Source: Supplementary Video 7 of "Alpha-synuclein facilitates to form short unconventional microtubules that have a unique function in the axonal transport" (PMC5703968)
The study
The authors ask how αSyn, a protein linked to Parkinson's disease, relates to microtubules (MTs) and axonal transport, using purified proteins, cultured dorsal root ganglion neurons and rat nerve.

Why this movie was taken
It is part of a cell-free assay of MT stability. MTs were polymerized from biotinylated tubulin (tubulin in the study was purified from porcine brain) without αSyn, or with 20 µM αSyn or αSyn E46K, a mutant found in inherited Parkinson's disease. They were put on streptavidin-treated glass in 1 µM paclitaxel, then washed with buffer without added paclitaxel. An anchored MT can pivot. Imaging is label-free dark-field (40× objective): bright means scattered light, with no fluorescent marker. After a title card, conditions are apparently shown one after another, named by on-screen labels. Yellow arrows mark the MT ends to follow, at their positions at the start. Played at 5× speed; the printed counter is probably seconds (unit not shown). Scale bar 5 µm.

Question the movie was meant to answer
Does MT length change over time, and does this differ between the three conditions?

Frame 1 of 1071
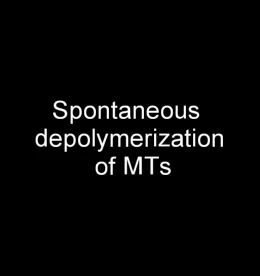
The system is a set of purified microtubules: hollow tubes of αβ-tubulin dimers stacked head to tail into protofilaments, which bind side by side. Dimers add as GTP-tubulin and hydrolyse the GTP after incorporation, so the older lattice is strained and tends to come apart from its ends. Paclitaxel counters this by binding β-tubulin inside the tube and strengthening contacts in the lattice. Here the biotinylated microtubules are held on streptavidin and washed with buffer lacking added paclitaxel. Drug should gradually leave the lattice, and with little free tubulin to replace lost dimers, the ends should shorten. Known dynamic microtubules lose micrometres within seconds during catastrophe; residual paclitaxel probably makes loss slower here.

The experiment asks whether αSyn, or the E46K mutant, present during polymerization alters that loss. αSyn could stabilize the lattice, weaken it, or leave it unchanged. Because anchored microtubules can pivot, true shortening must be separated from an end swinging away or out of focus.

No microtubule is visible yet: this frame is only a title card reading "Spontaneous depolymerization of MTs". It names disassembly without an added severing or depolymerizing agent as the process under study, but gives no evidence of length or stability in any condition.

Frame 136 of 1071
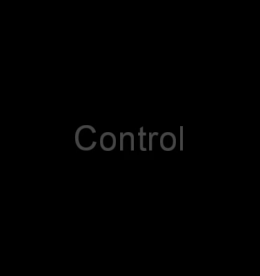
The first condition will be the control, presumably the microtubules polymerized from tubulin without αSyn, so their behaviour should set the baseline loss rate for tubulin and residual paclitaxel alone. No microtubule has appeared yet: this interval holds only the end of the opening title and a "Control" card that is now fading, so it says nothing about lattice stability.

The baseline matters because the two αSyn conditions can be read only against it. If control ends shorten after the wash, the assay can reveal protection or faster loss by αSyn. If they hold their length, the remaining paclitaxel is probably still enough to keep the lattice together over this period, and only a destabilizing effect would be easy to detect.

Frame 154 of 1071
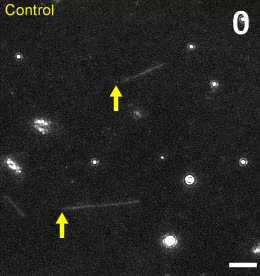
The control microtubules are intact polymers at the start of the count, with the counter at 0, so this frame sets starting lengths but shows no loss yet. The two arrowed microtubules measure roughly 14 µm (lower) and 9 to 10 µm (upper) against the scale bar, and an unmarked one of about 5 µm lies at the field edge. At roughly 1,600 dimers per micrometre, the longest holds more than 20,000 tubulin dimers, so even 1 µm of shortening would mean a large release of subunits.

All three are nearly straight, as expected for such stiff tubes, whose known persistence lengths far exceed these lengths. Each should therefore pivot almost as a rod, which helps separate rotation from real shortening. The upper microtubule fades close to its arrow, perhaps because that end is free and slightly out of focus, so its starting length is less certain. The much brighter particles are probably aggregates or debris; those that stay fixed can serve as landmarks.

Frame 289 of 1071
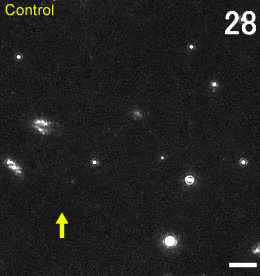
The control microtubules depolymerize completely. The lower one shrinks from about 14 µm to 10.5 µm at count 9, 5 µm at 19 and 3 µm at 23, and is gone by about 28; the upper one is gone by 23 and the short unmarked one by 13 to 14. The two arrowed polymers lose dimers from both ends, the short one mostly from one. The last remnants lie within the original lines while nearby particles stay sharp, so this is lattice loss rather than pivoting or defocus.

Both ends of the two arrowed polymers hardly move for the first four or five counts, then retreat at about 0.2 to 0.3 µm per count. If the counter is in seconds, that releases roughly 300 to 500 dimers per second per end, close to the 0.24 µm/s reported for drug-free brain microtubules in catastrophe (PMC6687165). The brief hold could be the last paclitaxel leaving the end lattice, which is a guess; once retreat starts, any remaining drug slows it little. Probably the GDP lattice, lacking caps and enough free tubulin, then lets its protofilaments peel outward at plus and minus ends alike, and the streptavidin anchors do not stop them. This fast baseline leaves ample room to detect protection by αSyn.

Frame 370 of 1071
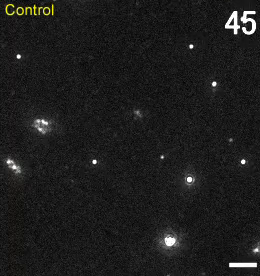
The control microtubules stay gone: from count 28 to 45 no filament reappears on the lines where they lay, so there is no rescue or regrowth. A small change of focus near counts 40 to 42 brings none back into view either, which further supports true disassembly over a tilt out of the focal plane.

Regrowth would need a surviving lattice end to build on and free GTP-tubulin above the critical concentration, typically micromolar. Neither is likely here. The roughly 28 µm of polymer lost held about 45,000 dimers, and if the chamber is about 100 µm deep, spreading them through the fluid above this field would give less than 1 nM tubulin. Any dimers still tethered through biotin–streptavidin would scatter too little light to be seen. A small spot that appears abruptly at count 31 and stays put is probably a particle settling on the glass, since it never elongates.

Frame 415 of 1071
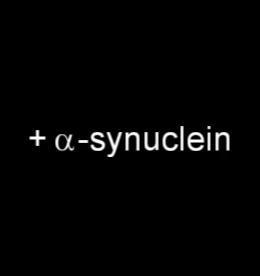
The next microtubules to be tested were polymerized with wild-type αSyn, but this interval shows only their title card, so nothing about their stability can be read yet.

αSyn is a small protein (140 residues) that is largely disordered in solution, with an acidic C-terminal tail. Other work reports that it binds tubulin, though its effects on assembly vary between studies. It could act here by staying bound along the lattice and holding dimers together, or by changing how the lattice was built during polymerization. It could also weaken dimer contacts, or leave them unchanged. Weakly bound αSyn might be lost in the wash, so an absence of protection would not rule out binding.

The control gives a clear test: its ends retreated at roughly 0.2 to 0.25 µm per count, and all its microtubules were gone by 28. Polymer persisting beyond that would suggest protection, but starting lengths differ, so the retreat rate per end is the fairer comparison.

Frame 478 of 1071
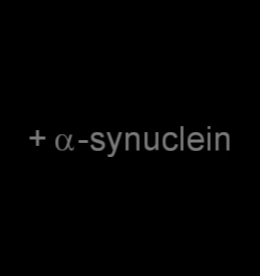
The microtubules polymerized with αSyn are still not in view: the title card has only begun to fade, so this interval gives no evidence about their lattice or how fast it comes apart.

When they appear, the pattern of loss may say more than survival alone. If αSyn strengthens dimer contacts all along the lattice, both ends should retreat more slowly than in the control, or not at all. If it acts only at scattered sites, an end might shrink at the control rate and then pause. If it has no lasting effect, or was washed away, both ends should retreat as the control's did. Even clear protection would not show whether αSyn was still bound or had left behind a sturdier lattice during assembly, because dark-field scattering does not reveal αSyn itself.

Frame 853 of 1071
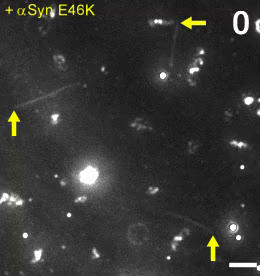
The microtubules assembled with wild-type αSyn stay almost whole for all 45 counts, so their lattice sheds dimers far more slowly than the control lattice, which was gone by about 28. The two arrowed polymers shorten only from about 7 to 6.5 µm and from about 7.5 to 6.7 µm, keeping about 90% of their length; at the control rate both would have vanished by about 15 to 19. Their arrowed ends creep back at 0.01 to 0.02 µm per count, at least ten times slower than control ends, and their opposite ends do not measurably move. Both keep to their original lines. αSyn probably strengthened dimer contacts or left a sturdier lattice, since slow loss at the ends is what protection along the lattice would give, but more residual paclitaxel in this chamber could look the same. In another assay αSyn instead raised catastrophe frequency in growing microtubules (PMC5024109), so the effect may depend on conditions.

The microtubules assembled with αSyn E46K now come into view, intact at count 0: three arrowed polymers of about 12.5, 9 and 7.5 µm. At the control rate of 0.2 to 0.25 µm per count at each end, the shortest should vanish by about 15 to 19 and the longest by about 25 to 32; at the wild-type αSyn rate all three would barely change. The slight bends in the two longer ones probably reflect anchoring at several points, since such stiff tubes would otherwise lie nearly straight.

E46K replaces an acidic glutamate with a basic lysine in αSyn's N-terminal repeat region. The added charge could strengthen attraction to tubulin's acidic tails, yet other work found that E46K hardly folds on tubulin and aggregates it (PMC5024109). The bright clusters cannot be identified as αSyn or tubulin aggregates without a label.

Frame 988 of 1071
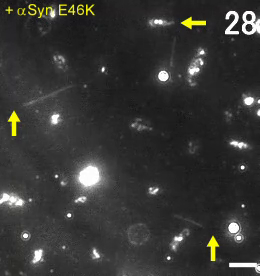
The microtubules assembled with αSyn E46K depolymerize, more slowly than the control but clearly faster than those with wild-type αSyn. By count 28, when every control polymer had disappeared, the three have shortened from about 12.5 to 10 µm, 9 to 5.5 µm and 7.5 to 5 µm, keeping roughly 70% of their total length, whereas the wild-type αSyn polymers still held over 90% at that count. The remnants lie on their original lines, so this is end loss rather than pivoting.

The arrowed ends lose about 1.5 to 2.7 µm each, averaging 0.05 to 0.1 µm per count, some two to five times slower than in the control. They go in spurts: the shortest polymer's arrowed end hardly recedes at first, loses over 1 µm between counts 12 and 17, then slows; the longest's stalls from about 19 to 28; the 9 µm polymer's loses over 1 µm between 19 and 26. Within spurts the rate is near 0.2 µm per count, close to control, so the lattice probably has stretches that peel freely and places that hold. The shortest polymer's other end barely moves, while the 9 µm polymer recedes at both; polarity or a local attachment could explain the difference.

This is partial protection of the patchy kind: E46K may act only at scattered sites, or single biotin anchors may arrest the ends. Different residual paclitaxel between chambers could also contribute.

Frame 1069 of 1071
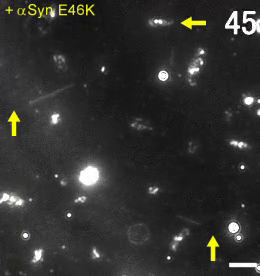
The microtubules assembled with αSyn E46K keep losing subunits slowly and are still present at count 45, 17 counts after the last control polymer vanished. From count 28 they shorten from about 10 to 9 µm, 5.5 to 4.8 µm and 5 to 3.5 µm, leaving close to 60% of the starting polymer. Loss stays uneven: the arrowed end of the upper, shortest polymer retreats at about 0.08 µm per count and the longest's resumes after its stall at about 0.07, while the arrowed end of the middle-length polymer nearly stops. The upper polymer's far end stays put, though it grows fainter after about count 36, so a slight late loss there is uncertain.

Total loss falls from about 0.3 µm per count before count 28 to about 0.2 after it, and no polymer runs to completion as the controls did. Ends that start, stall and restart fit a lattice with scattered resistant places better than one that releases dimers uniformly slowly, or one fully protected until a protein or drug leaves. E46K microtubules thus end between the control, all gone, and wild-type αSyn, about 90% left. Bound αSyn, altered assembly, anchors and residual paclitaxel remain indistinguishable as causes.

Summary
Microtubules are stacks of αβ-tubulin dimers whose GDP lattice is strained and comes apart from its ends unless GTP caps or paclitaxel hold it together. Here they were anchored to glass and washed without added drug, with little free tubulin to replace losses. Control microtubules (about 14, 9 and 5 µm at count 0) were gone by about count 28, and none regrew by 45. Both ends of the two arrowed ones hardly moved for four or five counts, then retreated at about 0.2 to 0.3 µm per count, close to the drug-free rate for brain tubulin (PMC6687165). Microtubules made with wild-type αSyn (about 7 and 7.5 µm) still had about 90% of their length at 45, having lost only 0.5 to 0.8 µm each, at the arrowed ends. Those made with αSyn E46K (about 12.5, 9 and 7.5 µm) shortened in spurts to about 9, 4.8 and 3.5 µm, keeping close to 60%. αSyn, directly or through altered assembly, probably slowed dimer release strongly, and E46K did so only partly.

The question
Length does change, and it differs between all three conditions. Control polymers disappear by about count 28 (frames 154, 289, 370). Wild-type αSyn polymers barely shorten, their moving ends losing 0.01 to 0.02 µm per count (frames 503 to 721). E46K polymers lie between, their arrowed ends averaging about 0.05 to 0.1 µm per count (frames 853, 988, 1069). Remnants stay on their original lines, so pivoting does not explain the loss. Two or three microtubules from one field per condition, and possible differences in residual paclitaxel, limit the causal claim. In the paper's companion pivoting movie, whose condition is not named, one microtubule shrinks from about 10 to 3 µm while a neighbour's visible end hardly moves, so single polymers in one field can differ widely.

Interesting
First, protection looks lopsided. With wild-type αSyn only the arrowed ends recede. With E46K the longest and shortest polymers lose mainly at the arrowed end, though the middle one loses similar amounts from both. αSyn could protect one polarity more, or local anchors could hold some ends. The asymmetry is clear in four of five polymers, its cause is not, and the arrows mark ends chosen because they moved. Polarity-marked microtubules with sparser biotin would test it.

Second, E46K loss is stepwise: spurts near 0.2 µm per count, close to control, separated by stalls of about 6 counts or more. This could mean scattered resistant places in an otherwise ordinary lattice; stable GMPCPP islands interrupt depolymerization in a similar way in other work (PMC7423891). I am fairly sure of the stalls, less of the mechanism, since anchors could also cause them. Labelled E46K, with end tracking and matched, measured paclitaxel, would show whether stalls coincide with bound protein.

Third, two E46K polymers are gently curved, whereas control ones are nearly straight. The lattice might be more flexible or have a different protofilament number, but multipoint anchoring is at least as likely; my confidence is low. Cryo-EM and thermal bending of microtubules held at one end would distinguish these.

